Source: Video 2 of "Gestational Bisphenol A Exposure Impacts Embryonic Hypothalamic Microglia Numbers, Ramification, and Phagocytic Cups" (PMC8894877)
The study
The authors feed pregnant mice control chow or chow containing the plasticizer bisphenol A (BPA) from embryonic day 0.5 (E0.5) to E15.5, and examine microglia, the resident immune cells of the brain, in the embryonic hypothalamus.

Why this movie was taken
It is the BPA example (50 mg BPA per kg diet); the control is a separate movie. A 350 µm live hypothalamic slice from an E15.5 Cx3cr1-CreERT2; Rosa26-tdTomato embryo (sex not determined) was filmed on a confocal microscope at 37°C. Cre was induced by 4-hydroxytamoxifen given to the dam at E11.5 and E12.5, so microglia express tdTomato, shown in white on black; other cells are not labelled. Single panel. The paper describes imaging over 5 h; frame interval and scale are not given. The file is a screen recording: the black side borders, cursor and player controls are not data, and the player clock (00:00 to 00:06) is playback time, not experimental time.

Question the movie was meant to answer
What do the shapes and processes of labelled microglia look like over time in a BPA-exposed slice, including how far processes extend and whether rounded, cup-like structures (phagocytic cups) are present?

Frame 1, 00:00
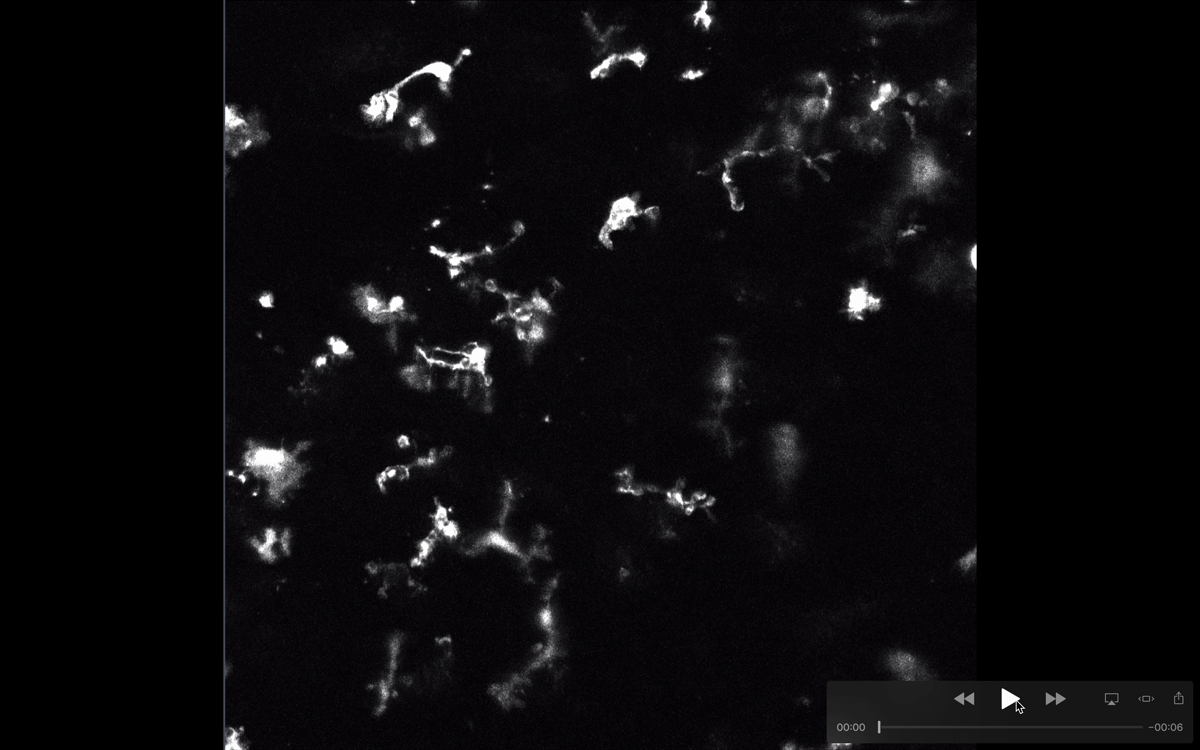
These are microglia, the resident macrophages of the brain, in a living slice of hypothalamus from an embryo whose mother ate BPA. They descend from yolk-sac progenitors that enter the brain around E9.5 to E10.5 in mice, and by E15.5 they share the tissue with dividing progenitors and newborn neurons, which are unlabelled here. Microglia survey by extending and retracting actin-driven processes, and engulf dying or surplus cells by wrapping membrane around them as a phagocytic cup. Cytoplasmic tdTomato reports cell shape and Cre history, not activation, and Cx3cr1-driven Cre can also mark macrophages at the brain's borders. The movie asks how far processes reach and whether cups form under BPA.

At the start the population is mixed, as is common for immature microglia. Some cells are compact with stubby protrusions, others elongated, and a few send out long, thin, sparsely branched processes. Several processes end in swellings or small rings with dark centres, and some cell bodies enclose dark, rounded spaces. These are candidate cups or phagosomes, but a loop of process or a vacuole would look similar, and the cargo is unlabelled. Hazy cells probably lie out of focus. One still frame cannot show motility, and BPA's effect needs the control movie.

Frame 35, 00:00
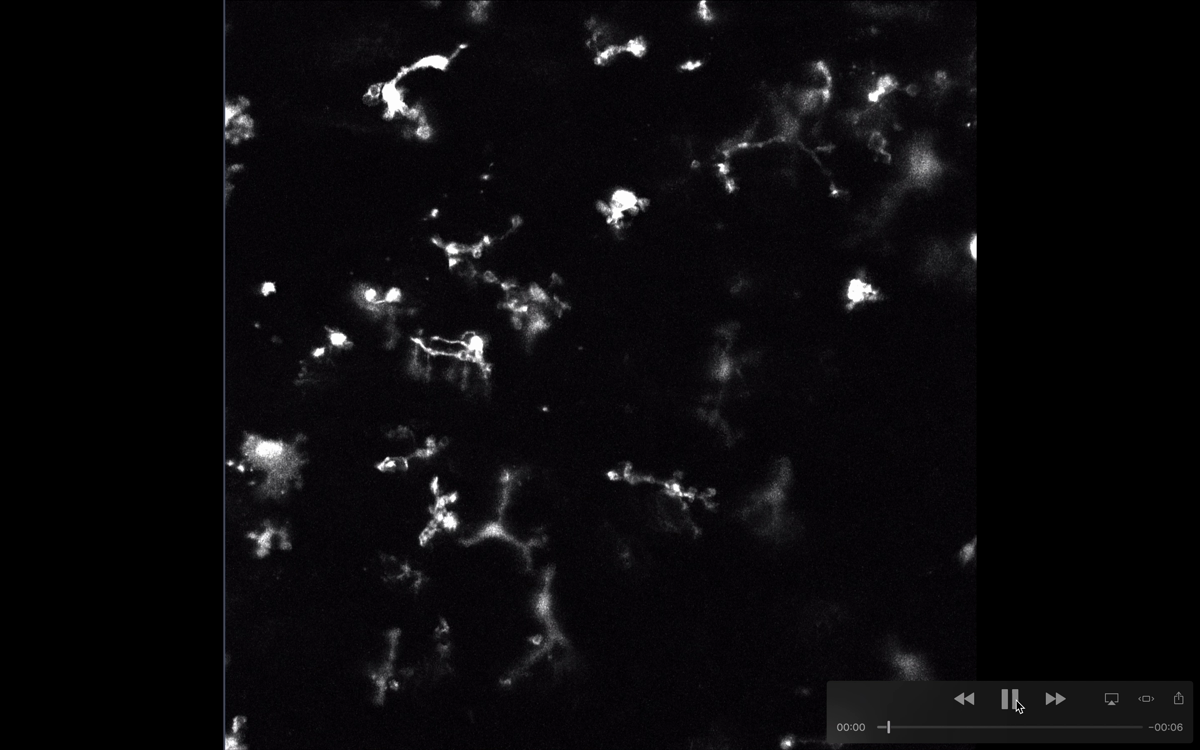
The microglia are actively remodelling while their cell bodies mostly hold position, as expected of surveying cells that extend processes in one place and withdraw them in another, probably through local actin assembly and contraction. The central compact cell pulls in its trailing arm, rounds up with a curved process on the opposite side, then becomes a knobbly mass with short protrusions. The branched cell's downward hook shortens slightly while another branch lengthens and ends in a small swelling. Cells shift together a little, so slice drift is discounted here.

The elongated cell with the long process moves bright cytoplasm toward a neighbouring patch, leaving a small ring with a dark centre at its edge. In a smaller cell, a curved process closes into a ring, then flattens. Both fit cup formation, but without labelled cargo, a folded process or vacuole remains possible. The paired-strand cell barely changes, so motility differs between cells.

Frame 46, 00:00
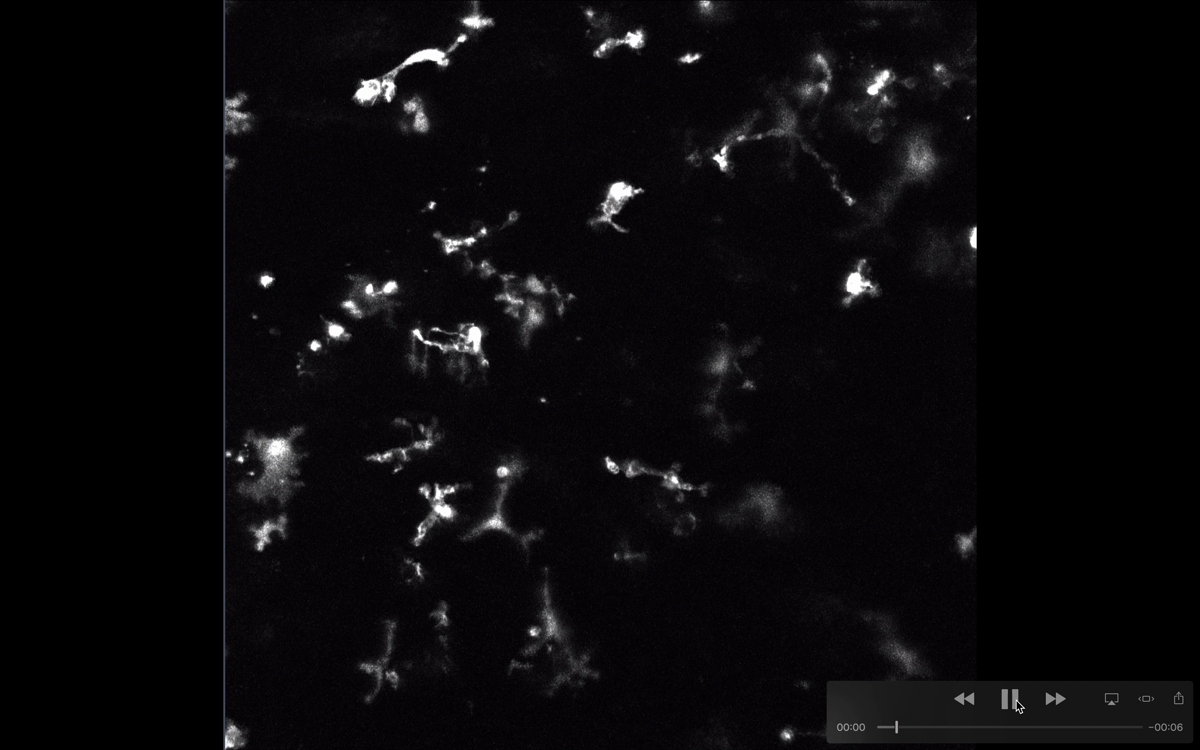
The microglia keep redistributing their processes, pulling back some while pushing out others, as local actin turnover would allow. The branched cell draws its hooked end into a compact tip while its opposite branch continues to lengthen. The central compact cell first curls out a claw-like process around a dark gap, then stretches into a body with small dark spaces and a forked foot. The claw may have been a brief attempt at engulfment, or simply exploration.

The elongated cell withdraws from the neighbouring patch, which stays behind, so the earlier shift of cytoplasm was probably a transient contact or overlap. Its withdrawn end becomes a lobed mass with dark pockets, while its thin far end now approaches another bright cell.

A small ring appears beneath the beaded horizontal cell. Another closes near the top-right cell group, then fades. Both are candidate cups, though a loop crossing the focal plane could look the same. The paired-strand cell remains nearly static.

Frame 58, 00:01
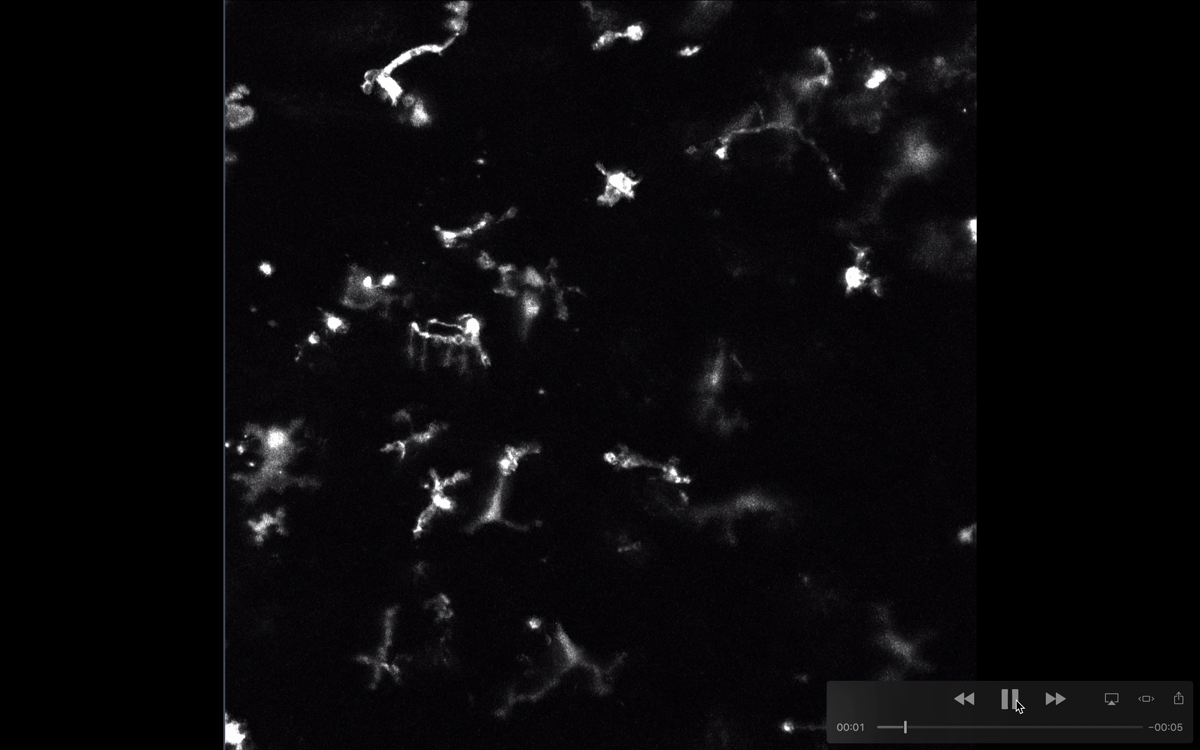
The microglia keep probing in short bouts, and some now send out longer arms. Between the beaded cell and its hazy neighbour, the neighbour changes from a rounded patch into a cell with an arm reaching toward the beaded cell. Its curved tip arrives where the small ring lay, and the ring is lost. That ring may therefore have belonged to the neighbour rather than the beaded cell. Lower down, another microglia spreads from an upright shape into a broad fork with a long new process, probably by actin-driven protrusion.

The central compact cell withdraws its forked foot, contracts, then sprouts short spikes all around, as if resetting its direction of search.

Candidate cups differ in duration. A small cell's tip closes into a ring, then reopens as a fork, favouring exploration or failed capture over completed engulfment. A tiny ring on the otherwise static paired-strand cell persists, consistent with a phagosome or a vacuole.

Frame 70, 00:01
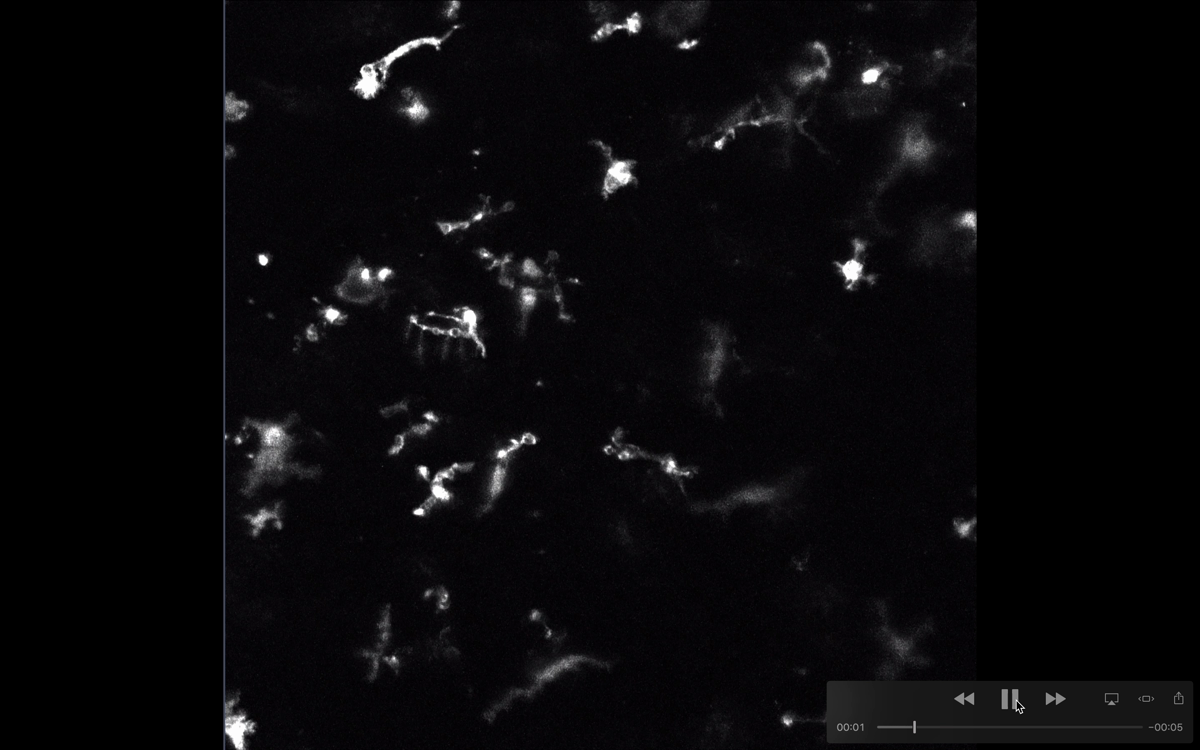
Withdrawal is now as prominent as extension, and several microglia trade multiple processes for one main axis. The broad-forked cell from the last note loses its fork and becomes a single curved arm, so that spread was a temporary probe. The upright cell near the middle of the slice pulls in its splayed foot while its opposite end curls into a small ring, a new candidate cup. The branched cell's long descending process shortens and fades, leaving finer twigs; retraction is likely, though tilting out of focus could contribute.

The central compact cell resorbs most of its spikes and then extends one hooked process, as if one protrusion had outcompeted the others, perhaps through local actin assembly. The elongated cell gathers its lobed end into a compact mass, and its thin far end no longer joins the bright neighbour.

A small cell's tip briefly forms a loop, then collapses. The paired-strand cell's tiny ring persists, still consistent with a phagosome or vacuole.

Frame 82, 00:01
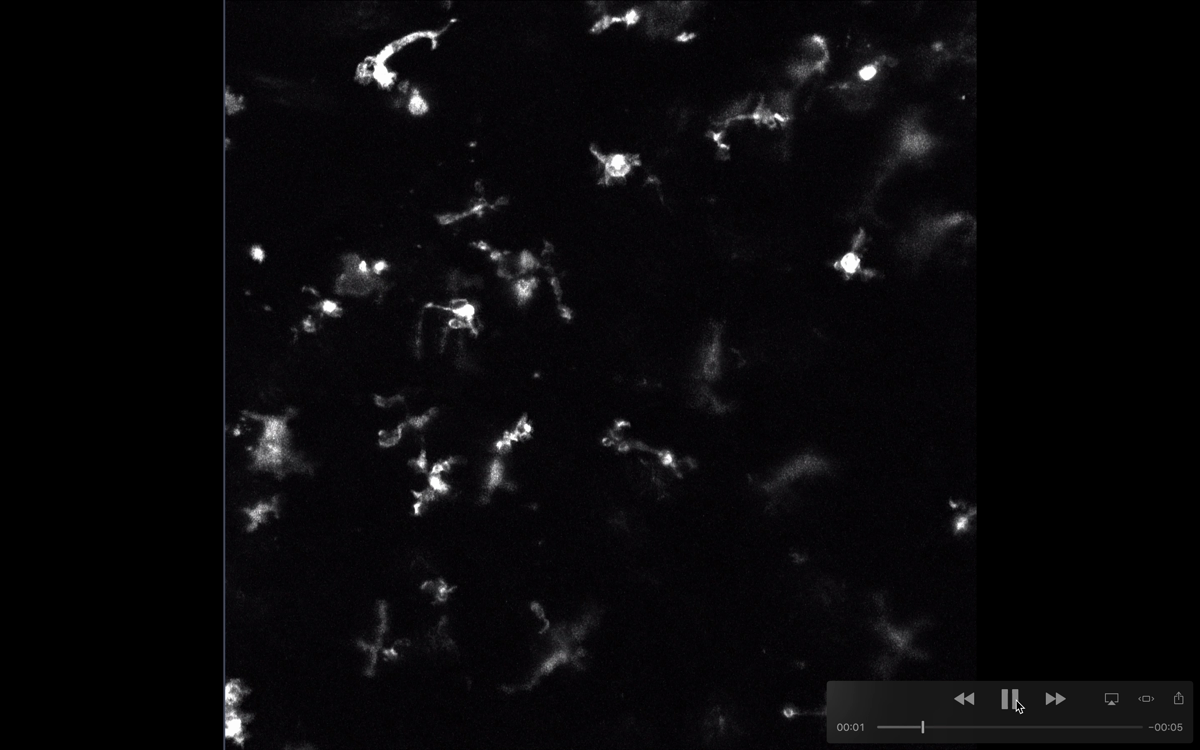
Even the paired-strand cell, nearly static until now, is remodelling. Its two strands first splay apart; then the lower one shortens back to the tiny ring it carried near the body, leaving the upper strand, fine descending twigs and the ring against the cell body. Retraction is likely, though tilting out of focus could contribute. The ring keeps its place and dark centre while the strand around it is lost, so a vesicle such as a phagosome or vacuole now fits better than a passing fold, though no cargo is visible.

The upright cell's candidate cup widens into a clear ring, then collapses into a lobed tip with small dark pockets. That could be a cup closing around cargo or an empty loop folding up; without labelled cargo, engulfment remains unproven. A small cell nearby curls its tip into an open hook that holds.

Long reach is also given up elsewhere. The hazy cell withdraws its arm from the beaded cell and its whole body moves away by about one compact-cell width after drift is discounted, so it translocates as well as retracts. The branched cell loses its fine twigs. The curved-arm cell broadens into a fork again, suggesting repeated probing, perhaps through renewed local actin assembly.

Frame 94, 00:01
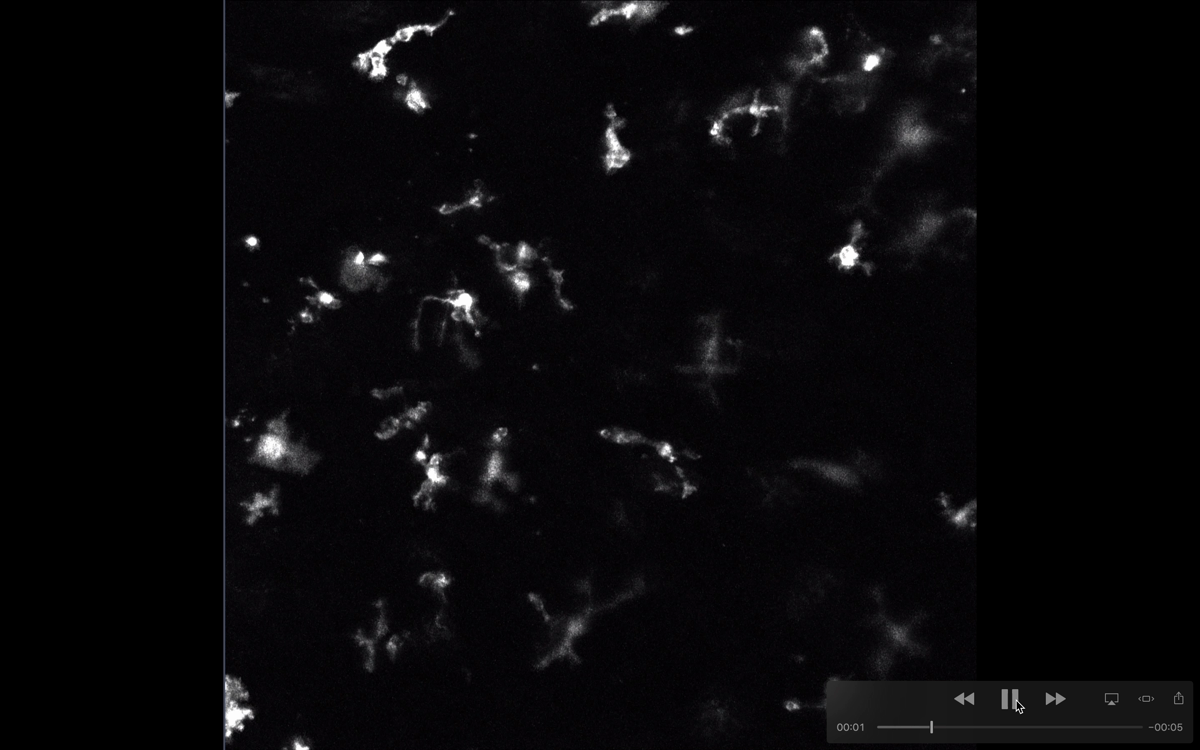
The microglia now swap rings and spikes for directed arms, so several candidate cups look short-lived. The upright cell's lobed tip smooths into a capsule enclosing dark pockets, then shrinks to a small ring. That could be a phagosome compacting its cargo, but an emptying loop or a fold leaving the focal plane fits equally well. The hook on the small cell beside it collapses into a knobbly body with small dark pockets. By contrast, the ring against the paired-strand cell's body stays.

The central compact cell loses its spikes, passes through a lobed stage and stretches along one axis into a tapered arm, suggesting another brief polarization, probably as actin assembly concentrates at one end. The broad-forked cell spreads four arms, then lengthens one, extending its reach again. A hazier upright cell gains side arms and becomes cross-shaped, though movement into focus could contribute.

One microglia is translocating. The hazy cell that had reached the beaded cell keeps moving away and has now travelled about two compact-cell widths since dropping its arm. Embryonic microglia are known to move their cell bodies widely (PMC10213237). Most other bodies stay in place once slice drift is discounted, so surveillance here is mainly, but not only, local.

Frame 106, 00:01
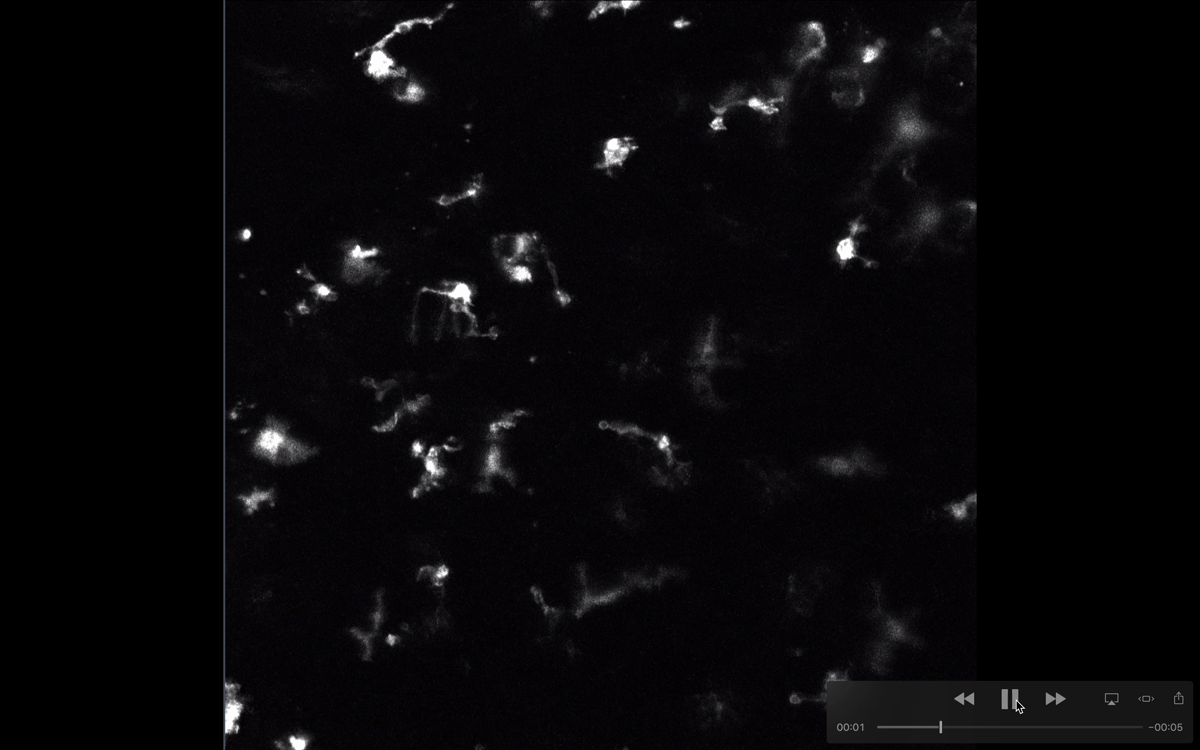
The microglia keep extending reach from one part of the cell while giving it up in another. The broad-forked cell lengthens its chosen arm further and loses its lower leg, so one protrusion again dominates, perhaps because actin assembly concentrates there. The central compact cell does the opposite, drawing its tapered arm back into a rounded, lumpy body with small dark pockets. The paired-strand cell sends a fine side process outward, ending in a small swelling, while the ring against its body persists. The translocating hazy cell slows.

The upright cell's small ring opens into a curved arm, which weakens the idea that it was a phagosome compacting cargo and favours a folded, exploring tip. The small cell beside it regrows a hook.

New rings nevertheless appear: the beaded cell's tip narrows to a tiny one, and a faint, larger one emerges beside the top-right group. Both are candidate cups, but the faint one may only be entering focus.

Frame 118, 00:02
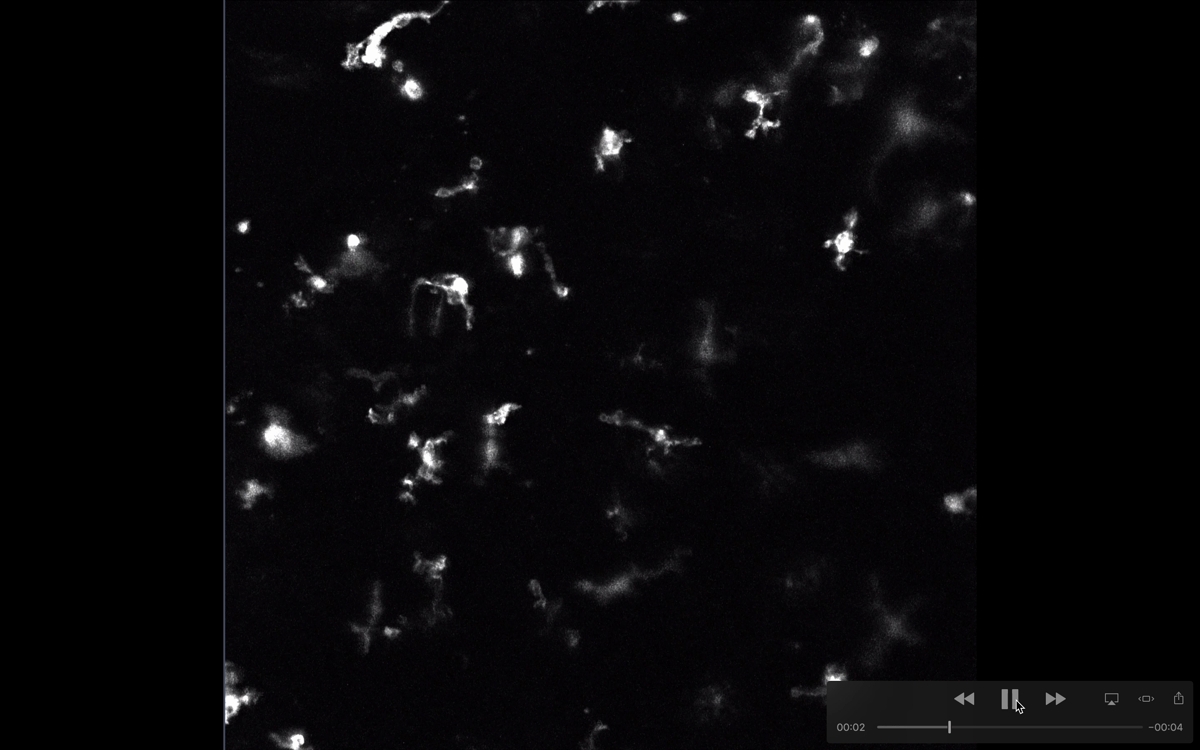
The microglia mostly exchange long, fine reach for compact or many-pointed shapes, while a few start new arms. The branched cell of the top-right group is the clearest case: its arched arm shortens, its hooked end fades, and it gathers into a bright body with short, knobbly feet, probably by contraction. The paired-strand cell gives up the swollen side process it had just extended, along with a hazy descending strand, and keeps two fine strands. The broad-forked cell loses its upright arm and becomes a single curved band, and the beaded cell withdraws its lower process while pushing a new one from the opposite side. A compact cell below the top-right group sprouts short processes all around.

Several candidate cups prove short-lived: the faint ring beside the top-right group breaks up, the beaded cell's tiny ring becomes a lobed tip, and the small cell's hook is resorbed. A small cell above the paired-strand cell, however, forms a round ring on a thin stalk that holds to the end of this interval, and the ring against the paired-strand cell's body also stays. Either could be a cup or phagosome, though an empty swelling or vacuole would look similar.

